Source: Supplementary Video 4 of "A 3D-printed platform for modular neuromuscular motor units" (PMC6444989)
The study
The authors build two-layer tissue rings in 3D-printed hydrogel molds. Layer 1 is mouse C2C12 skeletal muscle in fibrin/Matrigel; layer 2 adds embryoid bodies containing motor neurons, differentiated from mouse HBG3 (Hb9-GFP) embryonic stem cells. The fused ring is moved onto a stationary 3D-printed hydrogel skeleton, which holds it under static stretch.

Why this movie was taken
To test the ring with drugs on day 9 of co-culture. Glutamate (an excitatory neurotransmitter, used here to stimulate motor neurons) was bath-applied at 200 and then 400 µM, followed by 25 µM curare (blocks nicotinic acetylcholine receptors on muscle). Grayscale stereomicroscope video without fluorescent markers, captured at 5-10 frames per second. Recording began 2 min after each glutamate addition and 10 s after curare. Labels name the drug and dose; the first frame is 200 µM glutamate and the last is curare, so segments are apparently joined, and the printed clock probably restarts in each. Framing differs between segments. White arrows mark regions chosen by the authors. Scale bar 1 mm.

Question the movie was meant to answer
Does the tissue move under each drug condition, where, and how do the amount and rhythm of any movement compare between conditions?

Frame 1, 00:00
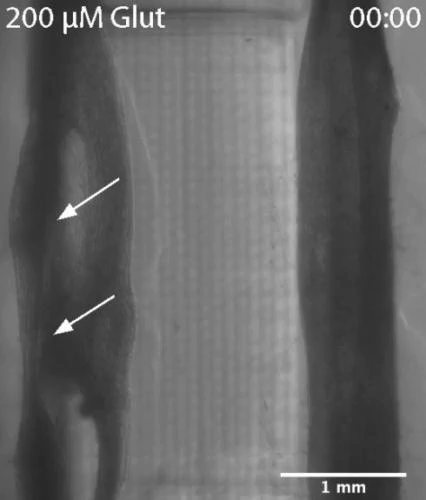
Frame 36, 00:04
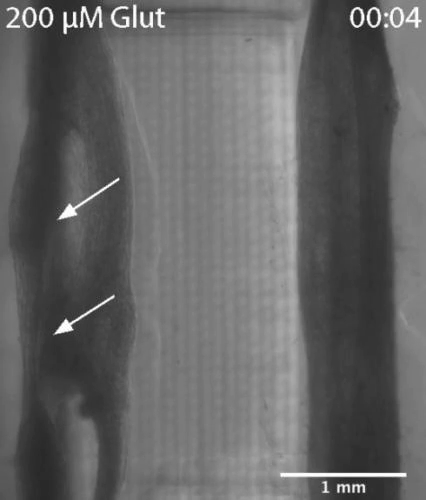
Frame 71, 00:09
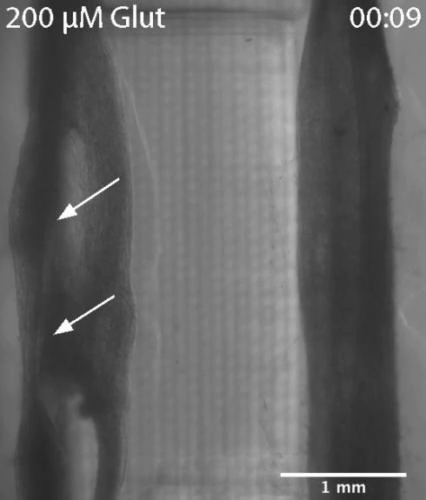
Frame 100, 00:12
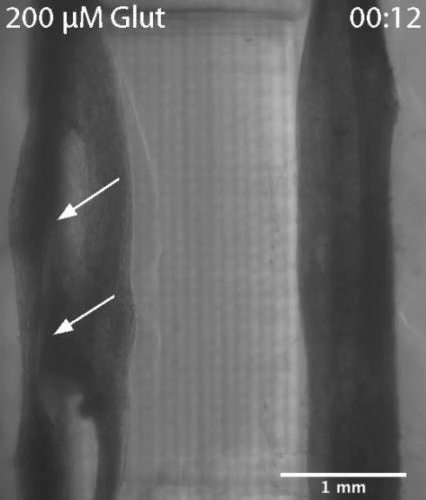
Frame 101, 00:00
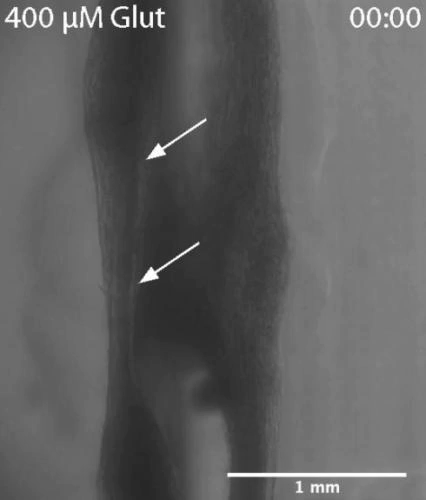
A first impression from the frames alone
Doubling glutamate does not speed the twitch rhythm, which is if anything slightly slower. Seen (notes' frame-by-frame measurement; the contact sheets are too coarse to show it): the same strand makes 18 twitches at 200 µM (interval 0.73 ± 0.04 s) and 17 at 400 µM (0.79 ± 0.03 s), with no drift in either recording. The authors' caption reports frequency rising with glutamate. Inference: glutamate may be saturating, may be limited at 400 µM by desensitization or partial depolarization block, or may only act on a rhythm already present. A rhythm of about 1.5 per second two hours after embryoid bodies were added to another ring, probably too early for synapses, makes the last option credible. There is no drug-free baseline. Part of the small slowing depends on the two segments' frame intervals being correct.

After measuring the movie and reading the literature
More glutamate did not quicken the muscle twitch
In this movie of one lab-grown muscle ring, twitches come about 1.3 times a second at both glutamate doses, and the published rise in rate probably reflects a whole-pixel tracker that missed many small twitches in the lower-magnification recording.

One ring of mouse muscle with motor-neuron bodies was filmed in 200 then 400 µM glutamate, then curare. The paper says twitching quickened with dose, from 1.08 to 1.33 per second, and became smaller. The cause of any dose effect cannot be tested here: there is no drug-free, antagonist or washout film.

The pixels agree with the first reader. Sub-pixel tracking finds 18 peaks in 100 frames at each dose, one cut by the segment start: 0.734 ± 0.047 s apart at 200 µM and 0.787 ± 0.040 s at 400 µM. The rate ratio is 0.93. In frames the doses do not differ significantly, so the small slowing depends on the clocks; the absence of a rise does not. Twitch size is also similar, about 3.0-3.8 and 3.4-3.8 µm in roughly matched windows. The rhythm is at noise level in curare.

Why did the authors see a rise? All seven peaks they plot in the first 13 s at 200 µM fall on movie twitches within 0.05 s, so it is the same recording with 11 of 18 twitches missing. Their two-level traces have heights in the ratio 1.43, and the scale bars give a pixel-size ratio of 1.41. This suggests each plotted twitch is one whole pixel. I tested that by tracking in whole pixels in 14 random windows: apparent rates were 0.86 ± 0.40 Hz at 200 µM and 1.23 ± 0.18 Hz at 400 µM, and the 400 µM film reduced to the lower magnification fell to 0.84 ± 0.51 Hz. Magnification alone can make the false rise.

Several results are weak or adverse. The false rise reaches the published factor in only 59% of window pairs. Plotted twitches were the larger ones at two of three sites. The 400 µM plot covers 29-54 s, has 0.4 s gaps that the movie lacks, and does not lock to my rhythm. The authors' script was not available, and Methods neither state nor exclude sub-pixel fitting.

Saturation and a rhythm set elsewhere remain open. Another preparation twitched at about 1.44 Hz without glutamate, but the paper says that rhythm ceased and that glutamate started this one. A later study with overlapping authors found that 300 µM glutamate slowed a spinal cord-muscle rhythm from 2 to 1.5 Hz, so a flat response is not surprising. What is left as new is narrow: this movie does not support the paper's dose claim, and a measurement cause is likely.

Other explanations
1. Real rise in rate outside the movie excerpt (about 10-15%). For: the paper plots 25 s per dose. Against: in the 13 s that overlap, 11 of 18 twitches at 200 µM are missing from the plot, and a truly denser 200 µM stretch after 14 s would raise, not lower, the 200 µM rate.
2. Wrong clocks (about 5%). At a shared frame rate the doses would be equal (p = 0.24); a 23% rise needs the 400 µM segment about 1.3 times faster than its clock. Against: Fig. 6d peak times reproduce 7.64 frames/s at 200 µM, and 0.40-0.41 s gaps fit three frames at 7.33/s at 400 µM.
3. Glutamate saturation, receptor desensitisation or depolarization block: explains a flat or slower rate; untested.
4. A rhythm independent of glutamate. For: about 1.44 Hz two hours after embryoid bodies were added in another preparation. Against: the text says the early rhythm ceased and that contraction began in response to glutamate, with no drug-free trace shown. Loss of the rhythm in curare suggests nicotinic receptors are needed; it does not test glutamate.
5. Dose order, time in drug or run-down causing the small slowing: not excluded.
6. Aliasing of a faster rhythm at 7-8 frames/s: unlikely, since many twitches span 2-4 frames, but not excluded without faster filming.

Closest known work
Nearest: PMC7190368 (opened; rat spinal cord explant on C2C12 muscle, overlapping authors). 300 µM glutamate lowered contraction frequency from 2 to 1.5 Hz and made it more regular; AMPA/NMDA blockers nearly stopped it. Same: glutamate at hundreds of µM gives a steady ~1.5 Hz rhythm, not a faster one. Differs: spinal cord instead of embryoid bodies, baseline against one dose. Left as new: no rise from 200 to 400 µM in the 2017 ring, and the frame-by-frame account of its figure.
PMC6444989 (source, opened): same recording, opposite conclusion.
PMC6516829 (opened; human 3D co-culture): electrical endplate-potential frequency rose with glutamate, amplitude did not. This speaks for dose-dependence in another system.
PMC7064368 (opened; mouse motor neurons and muscle strips): 48 of 88 strips contracted spontaneously before optical stimulation. Supports rival 4.
PMC8839168, PMC4541893 (abstracts only): whole-pixel against sub-pixel correlation is a known measurement issue.
No published correction was found in a limited search.

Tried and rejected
Whole-frame difference: dominated by compression and illumination changes.
First peak pick on the 200 µM outer edge lost the twitch at frames 85-86, where two frames tie; adding the inner edge restored 18.
First whole-pixel run with one reference frame: one outer-edge window found all 18 twitches at 200 µM, others none; replaced by 14 random windows and references at native and reduced magnification.
Aligning the 400 µM figure trace by phase-locking: not significant.
First amplitude comparison used unmatched windows (2.7 against 3.9 µm); replaced by roughly matched windows.
Residual motion under curare: spectral peak at noise level, not pursued.

